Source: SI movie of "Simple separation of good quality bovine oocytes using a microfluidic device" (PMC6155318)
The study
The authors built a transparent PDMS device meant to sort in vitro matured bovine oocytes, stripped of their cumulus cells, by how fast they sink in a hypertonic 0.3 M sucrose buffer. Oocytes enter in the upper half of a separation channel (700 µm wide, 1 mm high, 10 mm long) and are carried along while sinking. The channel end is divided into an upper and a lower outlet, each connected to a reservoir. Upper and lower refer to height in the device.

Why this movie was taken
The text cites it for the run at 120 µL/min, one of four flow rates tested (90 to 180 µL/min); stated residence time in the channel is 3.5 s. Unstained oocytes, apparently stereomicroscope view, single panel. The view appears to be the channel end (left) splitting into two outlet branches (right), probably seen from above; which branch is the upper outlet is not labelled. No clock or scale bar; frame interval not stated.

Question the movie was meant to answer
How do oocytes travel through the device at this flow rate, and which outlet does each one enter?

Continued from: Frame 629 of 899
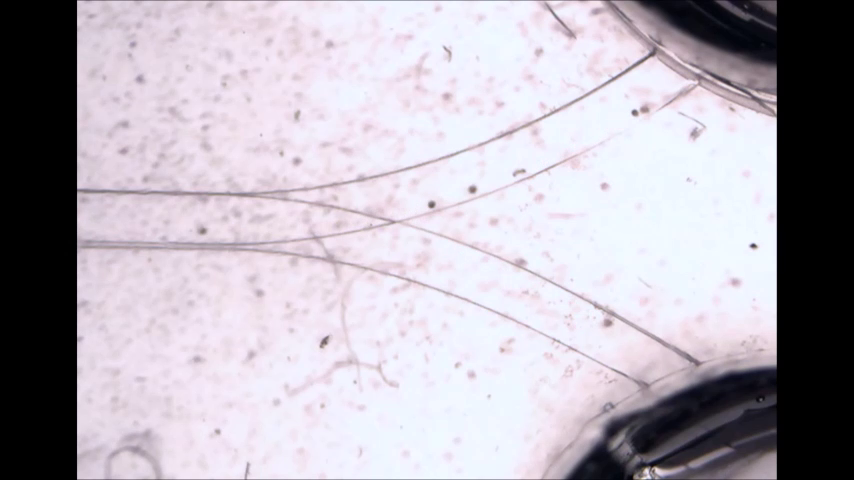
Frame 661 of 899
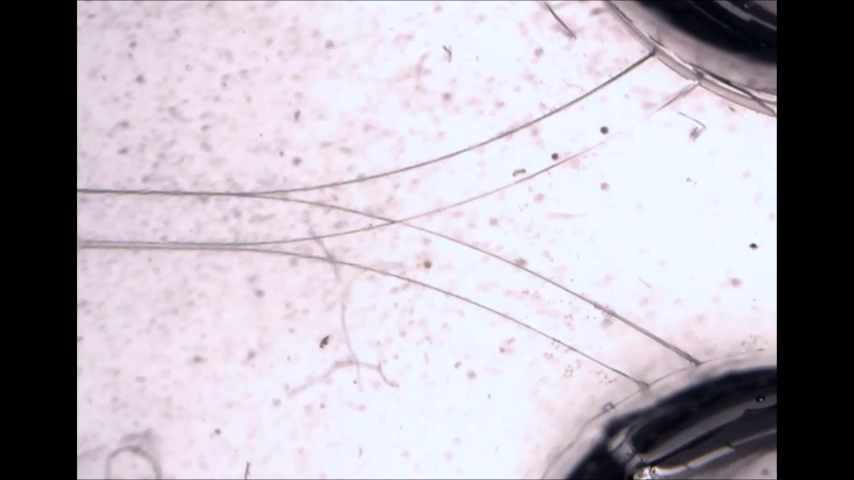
The device sends the twenty-fourth oocyte right, making eighteen left and six right, and no oocyte follows in the channel. It crossed the left branch's outer wall without deflection and covered about 3.0 mm, with no slowing like the twenty-first's. It therefore probably reached the split clear of the slow layer at the divider. It also looks paler and softer than the two left-branch cells, which hints at a different height, though cell-to-cell differences could do the same.

The twenty-second and twenty-third covered 1.9 and 1.8 mm, and their gap grew to about 0.75 mm. Over the whole interval they averaged about 60% of the twenty-fourth's pace. Their share rose briefly to nearly 70% while the twenty-fourth was crossing the overlap, chiefly because that cell slowed mildly there.

At the left reservoir mouth, the eighteenth and nineteenth drew level about one diameter apart, then passed the edge one after the other. The nineteenth probably overtook, so any contact did not bind their zonae. A dark body still lingers at the rim, where arriving cells almost stop. The twenty-first has disappeared near the right mouth.

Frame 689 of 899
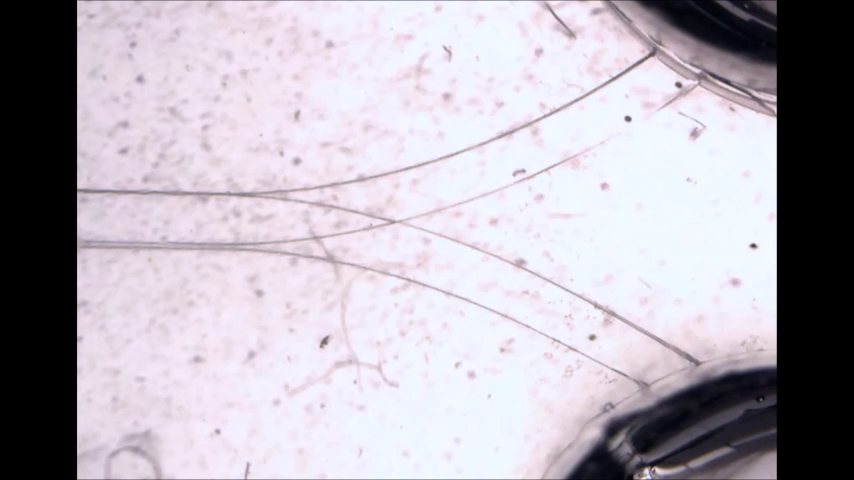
The device makes no new outlet choice: no oocyte enters the channel, and the tally stays at eighteen left and six right. The three oocytes in view are simply being carried out, so this gap reflects supply rather than sorting.

The two branches now differ strongly in pace. The twenty-fourth covered about 2.4 mm in the right branch, against 1.2 and 1.1 mm for the twenty-second and twenty-third in the left. The left-going pair has fallen from about 60% to 45–48% of its pace. The pair still runs within about 0.15 mm of its branch's right-hand wall, whereas the twenty-fourth keeps about 0.25 mm from its nearest wall, so side-wall drag can explain much of this. Settling toward an unseen floor could add to it.

The twenty-second has reached the left reservoir mouth, only slightly farther ahead of the twenty-third (0.83 mm), as expected for cells in similar flow layers.

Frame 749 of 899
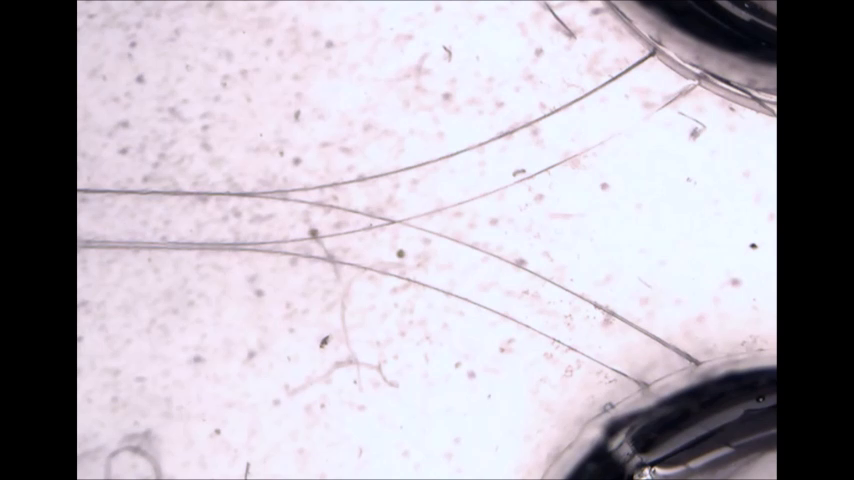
The device sends the twenty-fifth oocyte right, making eighteen left and seven right. The twenty-sixth follows it into the overlap on almost the same line, right of the midline, and is still unassigned. The remaining left-branch pair has passed the left reservoir edge, where a faint body still creeps along the rim, and the twenty-fourth has disappeared at the right mouth.

The twenty-fifth gives the clearest test so far of why oocytes slow at the split. It ran freely down the channel, then covered 0.8 mm while the twenty-sixth, still mostly in the channel, covered 1.3 mm. It slowed near the middle of its own branch, about 0.3 mm from either side wall, and crossed the left branch's outer wall without deflection. Side-wall drag is therefore unlikely; slow fluid against the divider, or an unseen floor or ceiling, fits better. If the divider is responsible, this cell arrived near the dividing height.

Their gap has closed from about 2.0 to 1.2 mm. Both covered less ground most recently, but shared frame timing could contribute, so the follower's own slowing is uncertain.

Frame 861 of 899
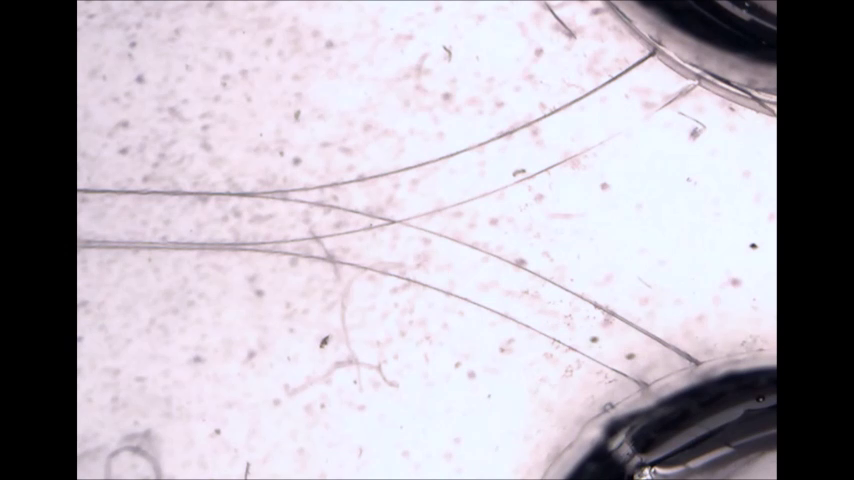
The device sends the twenty-sixth to twenty-ninth oocytes right, making eighteen left and eleven right. The last two are nearing the right reservoir mouth, and no oocyte follows in the channel. The right branch took three of the first nineteen cells but eight of the last ten, so arrival height may have changed during the run. The sideways path changed as well: the last six oocytes ran about 0.02 mm nearer the channel's right-hand wall than the first nineteen typically did. That points to an altered entry position or flow balance, though denser cells that settled in the supply line could also arrive later if right is the lower outlet. The view cannot separate these, and close neighbours are not independent tests.

The slowing at the split recurs but is often temporary. The twenty-seventh fell to about two-thirds of the pace of the cell behind, then recovered only slightly, to about 70–75% of the pace of the next cell in the channel. The last pair's gap closed from about 1.6 to 0.5 mm: the leader slowed first, then the follower remained slightly faster within the branch, probably in a different flow layer.

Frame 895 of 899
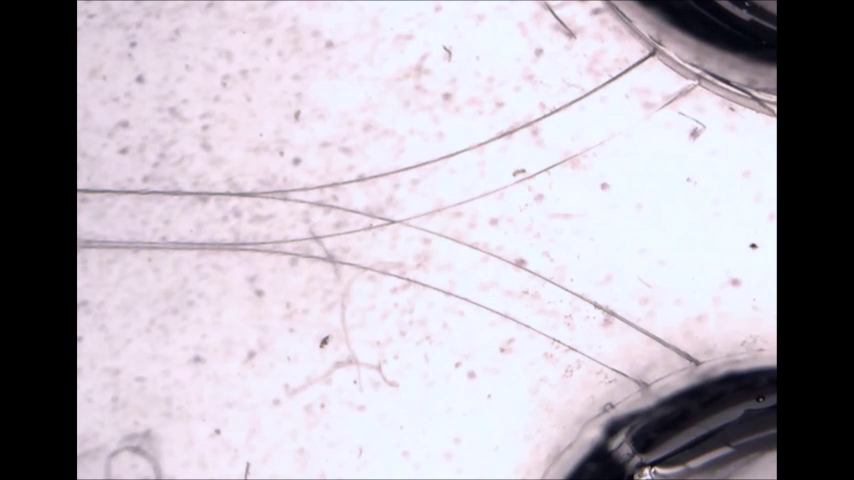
The device finishes clearing the view: the twenty-eighth and twenty-ninth oocytes are carried out toward the right reservoir, and no oocyte follows. The final tally is eighteen left and eleven right. The last pair advanced about 0.4 mm with their gap steady near 0.5 mm, so by the end both were moving at nearly equal speed. The leader turned paler near the mouth, probably by leaving focus or passing under the reservoir edge, and both then disappeared.

The slow travel seen earlier was therefore probably drag rather than lasting capture: no oocyte remains stuck at the split or along a branch in view. All twenty-nine were routed. Oocytes on nearly the same sideways line could part, which supports selection by height, but right-going cells ran on average about 25 µm nearer the channel's right-hand wall, so sideways position and outlet are linked. The movie does not show whether a cell's height came from sinking speed or from entry position, nor which branch is the upper outlet. The counts alone therefore cannot rank the cells by density or developmental quality.

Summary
Bovine oocytes in 0.3 M sucrose are expected to lose water, become denser and sink while flow carries them toward the split. There, their height should decide the outlet. This view shows the path and outlet, but not sinking or shrinkage.

The field was empty at frame 1. By frame 117 the first oocyte had gone into the left-curving branch. The first right-going cell was the fifth, by frame 293. Through frame 549, left predominated (fifteen to three); from the twentieth cell (by frame 581), right did. By frame 895, eighteen had gone left and eleven right, and the view was empty again.

Oocytes usually moved freely down the channel, but many slowed at the split, some briefly and some as far as the reservoir mouth. Left-going cells that crept ran within about 0.15 mm of their branch's right-hand wall, the slowest within 0.1 mm, where flow is slow; some right-going cells slowed near mid-branch, so the divider, floor or ceiling probably also matters. At the left reservoir edge, cells nearly stopped before fading. None remained stuck in view. Shared stop-and-go motion came from repeated images, so relative speeds are the more reliable ones.

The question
Partly answered. The oocytes' paths and branches are clear: all twenty-nine passed through, eighteen left and eleven right (frames 117–895). Most cells of both groups travelled right of the midline, and the fifth and sixth, and the thirteenth and fourteenth, came down almost the same lines yet parted (frames 293, 459). Right-going cells crossed the left branch's outer wall (frames 375, 581, 661), which supports stacked outlets and selection by height. Sideways position was nevertheless linked to outlet: right-going cells ran about 25 µm nearer the right-hand wall, with the twentieth and twenty-first as clear exceptions. It may contribute to the choice, or simply vary along with height.

The movie does not show which branch is the upper outlet, any cell's height or sinking speed, or its starting height. It therefore cannot show that density caused the choice, nor whether the outlets differ in oocyte quality.

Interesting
1. Right-going oocytes rose from three of the first nineteen to eight of the last ten. The last six also ran about 0.02 mm nearer the right-hand wall, so entry position or flow balance may have changed; later arrival of denser cells is the alternative. The shift is unlikely to be chance even with the split point left free (p about 0.004, treating cells as independent), but its cause is uncertain. Test: randomise or stir the supply, film from the side, and rerun the same oocytes.

2. Some oocytes slowed at the split in either branch, including the fourteenth and twenty-fifth, about 0.3 mm from both side walls (frames 459, 749). The twenty-first veered left before turning right and ended near the inner side of its branch (frame 581). Such cells may have reached the divider near the dividing height, making their sorting least repeatable. I am moderately confident in slow fluid, less in the divider. Test: side-view tracking and repeat sorting.

3. The close pairs fifteen–sixteen and twenty–twenty-one each shared an outlet, yet later separated. Lasting zona adhesion is unlikely; neighbours may alter each other's sinking. Confidence is low, with few pairs. Test: compare outlets of the same oocytes run singly and at controlled spacing.

